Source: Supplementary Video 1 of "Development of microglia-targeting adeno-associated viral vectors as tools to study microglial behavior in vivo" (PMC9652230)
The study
The authors build AAV vectors intended to express genes in mouse microglia, using an Iba1 promoter region plus target sites for two microRNAs (miR-9 and miR-129-2-3p), and test them in several brain regions and for live imaging.

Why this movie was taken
It is part of the live GFP imaging of virus-labelled cells, and corresponds to the upper panel of Fig. 6a. The vector carrying GFP was injected into the mouse cerebellum; 7 to 12 days later, acute slices were cut and filmed by spinning-disk confocal microscopy in the granule cell layer, at room temperature. No ATP is described for this recording; other movies in the series add it. Single panel, greyscale: brightness is GFP, which fills the expressing cell and reports its shape, not calcium. Images in this type of recording were taken every 2 to 6 s; the exact interval here is not given. Playback is 40 times real speed. There is no printed clock or scale bar in the frames shown. The separate round bright spot is not identified.

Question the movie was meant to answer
How does the shape of a GFP-labelled cell and its processes behave over time without added stimulation?

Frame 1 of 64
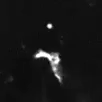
The cell filmed here is probably a microglial cell, the resident immune cell of the brain, lying among the densely packed granule neurons of a mouse cerebellar slice. The vector's Iba1 promoter region favours expression in microglia, while the miR-9 and miR-129-2-3p target sites should silence the transcript in cells rich in those microRNAs, mainly neurons and astrocytes (PMC12461629). GFP fills the cytoplasm and so reports shape. In living brain, microglia survey their surroundings by extending and retracting processes through actin remodelling, and ATP from damaged cells can draw those processes toward the source. With no ATP described here, the movie asks what the cell does unprompted.

At the start the cell is polarised, with one thick, blunt arm and one tapering process diverging from a broader central region, and a faint, veil-like edge along the tapering side that may be thin lamella. No rounded cell body stands out, so this may be a cluster of processes in the optical plane whose body lies above or below it; I say "cell" for the visible part. It shows few fine branches, which could reflect the less ramified form known for cerebellar microglia (PMC10198441), a reaction to injection and slicing, or thin processes too dim or out of focus to register. The small dark hole in the central region may be a vacuole or phagosome, or a gap enclosed by folded processes. One frame cannot show whether any part is moving.

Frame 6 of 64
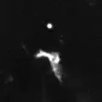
The cell is remodelling its processes without added stimulation while its central region stays in place. The blunt arm grows slimmer step by step and its end becomes more clearly forked, with a short pointed projection beside the main tip. The arm barely shortens but loses about a fifth of its GFP signal. The tapering process loses a similar share, including the dense GFP-filled strand near its tip, while the central region gains almost nothing. Cytoplasm is therefore probably leaving the optical plane as both processes tilt or thin, rather than flowing into the centre. The central region's steady signal argues against bleaching, and the unchanged width of the round spot against a large focus shift.

From the inner side of the tapering process, a very fine side projection appears within the first few frames, probably a filopodium-like probe. The dark hole in the central region gradually fills in. This rapid change fits a gap closing between moving folds slightly better than a stable vacuole, though a vacuole drifting out of focus remains possible.

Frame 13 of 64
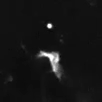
The cell keeps reshaping without added stimulation, and its blunt arm is now the part that changes most, losing about a third of its visible GFP. Both tips of the arm's fork thin and fade together, the lower one somewhat more, so the whole end is receding or leaving the optical plane rather than one branch acting alone. Over the same frames, the inner edge of the tapering process fills with GFP down to a small node, while its far tip dims and draws back slightly and its outer side spreads as a faint veil. The gain along the inner edge is much smaller than the arm's loss, and the central region does not brighten. Flow of cytoplasm could supply that edge, but most of the arm's cytoplasm has probably moved out of the plane or into parts too thin to see.

The fine side projection persists and now meets the process at the node, as expected of a filopodium-like probe. In the central region, the dark gap has become a curved cleft between two bright ridges rather than closing completely, which favours moving folds over a round vacuole.

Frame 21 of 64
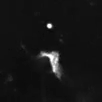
The cell keeps its main shape while its blunt arm continues to dim, so the remodelling is now mostly internal and at the arm. The central cleft breaks up into a mottled pattern as the outer ridge dims, and GFP-filled cytoplasm extends down along the tapering process, making its base broader and more evenly filled. This gradual, one-way change supports folds merging or sliding over each other better than a fixed vacuole. Small organelles that exclude GFP could also give the mottling.

At the blunt arm, the lower tip dims further and the upper tip becomes rounder and fainter, and the shaft behind them also loses some signal. The arm is probably losing volume through local actin disassembly, or sinking below the plane. A very faint, diffuse glow begins to spread beneath it in the angle between the two processes; its soft, edgeless look suits cytoplasm just out of focus, though a thin sheet is possible. The fine projection at the node still holds its length and brightness, so it outlasts a momentary flicker. The cell shows no net migration and no new long process, so its unprompted activity here is local reshaping.

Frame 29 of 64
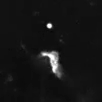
The cell consolidates its blunt arm into a single process while gathering cytoplasm at the node of the tapering process, still with no net migration. The two faint tips of the fork dim a little more, while the arm just behind them fills with GFP again into a compact, rounded end. Cytoplasm has probably collected behind the fading tips, although a small tilt into focus could also brighten this end.

The node widens and brightens, mostly late in the interval, while the thin far end beyond it stays dim and keeps its length, so the added cytoplasm is not explained by that tip drawing back. The fine projection at the node fades within the first frames, consistent with a filopodium being withdrawn, though it may have left the focal plane. Between arm and node, the mottling resolves into small dark pockets surrounded by GFP-filled cytoplasm, and the area beneath the outer shoulder dims. These pockets could be vesicles excluding GFP or gaps between folds, so the case for folds alone is now weaker.

The diffuse glow beneath the arm roughly doubles, and in the last two frames a short, sharper stub forms on the arm's underside, probably the start of a thin projection.

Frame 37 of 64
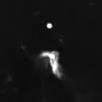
The cell sends out a thin, straight projection from the underside of its blunt arm, into the angle between its two processes, still without net migration. The projection lengthens away from the arm within about four frames, or 8 to 24 s at 2 to 6 s per image, reaching roughly a quarter to a third of the cell's length, and then holds. Growth at this pace suits a filopodium or narrow fold pushed out by actin, though a thin edge rising into focus could look similar. The diffuse glow around it keeps strengthening.

The arm's compact, rounded end becomes a smooth taper, with most of the change late in the interval: its upper corner recedes while its lower edge fills with GFP, probably as actin support shifts from one side to the other.

In the central region, the small pockets merge into one elongated slit between two strands running toward the node, and a second dim gap opens under the arched outer shoulder. Merging along the process axis favours gaps between folds or ridges over separate round vesicles. The node also loses its abrupt edge and grades into the far end, so the cytoplasm pooled there is probably spreading outward again.

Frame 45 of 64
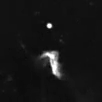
The cell continues to reshape its margins while its main axis stays in place, and the blunt arm now bends and narrows into a pointed hook. The arm's upper edge dims and recedes steadily, while its lower edge keeps the GFP signal, probably through actin loss on one side and retention on the other.

The thin projection under the arm swings its free end away from the tapering process toward the blunt arm, while its base stays against the arm's underside, and it then becomes broader and more diffuse. Its pivoting supports a mobile thin projection, perhaps a narrow sheet seen partly edge-on.

Along the tapering process, GFP-filled cytoplasm closes the lower part of the slit and fills the far end more evenly, while the outer veil becomes uneven, as if ruffling, with one spot on its inner margin beginning to bulge. Shortening of the slit again suits moving folds. The tapering process gains about twice what the arm loses, so besides any flow from the arm, cytoplasm has probably tilted into focus.

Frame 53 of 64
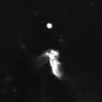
The cell now builds a bright lobe at its outer shoulder while its blunt arm fades, still without net migration. The arm thins to a faint strand while the shoulder, previously a dim arch over a gap, fills from a small spot at its top into a bright, knobbly lobe. The two changes run in parallel, so some cytoplasm may drain from the arm as actin pushes out or folds the membrane at the shoulder. But the shoulder and centre gain more than twice the GFP that the arm loses, so most of the lobe has probably come into the optical plane from above or below, as a fold rising or the cell tilting.

On the outer side of the tapering process, the small bulge grows into a short, pointed spur and sharpens, probably a new protrusion or a ruffle seen edge-on within the veil.

The projection beneath the arm loses its edges and merges into the dim film around it, while the film's total signal falls by about a third. It may have flattened into a thin sheet or sunk out of focus; the fading keeps both open.

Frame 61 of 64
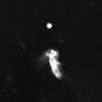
The cell keeps withdrawing its blunt arm while it rounds up the shoulder lobe and the far end of the tapering process, still without net migration. The arm's last sharp strand blurs into the dim film beside it, leaving a short, fuzzy stump. This probably means that the strand has thinned or flattened into a sheet, though sinking out of focus would look similar. The shoulder lobe changes from knobbly and angular to more rounded, as expected if its folds are merging or cortical tension is smoothing it.

In the tapering process, GFP-filled cytoplasm collects at the tip, which becomes blunter, while a mottled, dimmer patch appears just behind it. Cytoplasm is probably being redistributed there, with small folds or GFP-excluding organelles giving the mottling. The outer spur persists with little change, which favours a stable small protrusion over a passing ruffle.

So far, this cell has shown continuous local remodelling without added ATP, but no sustained outgrowth of a long process.

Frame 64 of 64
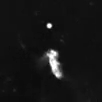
The cell changes only slightly over these last frames, continuing the same slow trends in place. The small knob at the base of the withdrawn arm and the shoulder lobe dim a little, while the far end of the tapering process becomes slightly rounder and fuller and the veil beside it grows faintly clearer. Cytoplasm is probably still leaving the arm's base, while the distal margin spreads locally through actin remodelling, but changes this small could also come from a slight tilt through focus. The outer spur remains but dims and shortens slightly, so it may be starting to withdraw.

Across the movie, the cell lost its blunt arm from view, built a lobe at the shoulder and kept its main axis, without migrating or sustaining a long new process. Unprompted shape change is therefore clear, but shape alone cannot confirm that the cell is a microglial cell or separate surveillance from a response to slicing.

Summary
A GFP-labelled cell, probably a microglial cell given the vector's Iba1 promoter region and microRNA target sites, or processes of one whose body lies out of plane, reshaped itself while its main axis stayed in place. Microglia elsewhere do this by local actin remodelling; here GFP shows only where cytoplasm lies in one plane. At 2–6 s per image, 64 frames would span about 2–6 min if each is one acquired image, so I give times as frames. From frames 1 to 13, the blunt arm slimmed, forked and lost about half its signal, the tapering process lost its pointed, GFP-dense tip, and a fine side projection appeared, persisting to 21 and gone by 29. A diffuse glow grew beneath the arm from 13 to 37, and a thin projection grew into it from the arm's underside (28 to 33). From 13 to 37, the arm's end became one curved taper, while the central region passed from cleft to mottling to slit. From 37 to 53, the arm thinned to a strand, the thin projection pivoted and blurred, and the shoulder became a bright lobe with a spur below. By 64, the arm was a fuzzy stump and the cell a compact, blunt-ended column. Total GFP in view fell by about a quarter by frame 20 and recovered to about 95% by 60, so bleaching cannot explain the fall, and cytoplasm probably moved out of and back into the plane as well as within it.

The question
Partly answered. Without added stimulation, this cell changed shape continuously. It lost its arm from view (frames 1, 37, 53, 64), built a shoulder lobe (46 to 54), rounded the end of its tapering process (53 to 64), and made small protrusions: a fine one lasting about 20 frames (3 to 21), a thin one under the arm (28 to 47), and a spur (growing from 38, present at 64). It neither migrated nor sustained a long new process. Baseline surveillance elsewhere does not need the P2Y12 receptor that guides processes to damage (PMC5783715), so motion without added ATP is expected. The round spot's steady position and width argue against sideways drift or a large focus shift, but its core is saturated and some faint background objects change, so slight focus drift or tilting of the cell remains possible. In a companion unstimulated recording (Supplementary Video 2), some GFP-labelled process fragments fall to about a fifth to two fifths of their starting signal while a nearby cell body stays bright, so such local losses are not peculiar to this cell. One cell, filmed briefly in one plane, cannot confirm microglial identity or separate baseline surveillance from a response to injection, slicing or room temperature.

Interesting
First, as the arm lost signal, a soft glow grew beside it (frames 13 to 37), well before the arm thinned to a strand. The arm may have flattened into a lamella, or turned deeper and out of focus; the glow's lack of edges slightly favours the second. Z-stacks with a membrane-targeted marker would separate these, and total GFP across the stack would test whether cytoplasm moved into the shoulder, whose gain (45 to 53) is more than twice the arm's loss.

Second, dark gaps in the central region opened, merged into a slit and filled (frames 1, 13, 37, 53). Moving folds seem somewhat likelier than vacuoles, with low to moderate confidence. If folds seal, they could take up fluid; a fluorescent dextran bath would reveal uptake, and a membrane marker would show whether the gaps are open.

Third, the cell ended more compact than it began (frame 1 against 64). This could be a retreat from surveillance caused by slicing or illumination, or one phase of ordinary cycling. Compaction in this view is fairly clear, its cause is not. Longer recordings at physiological temperature, varied light dose and in vivo imaging would test this.

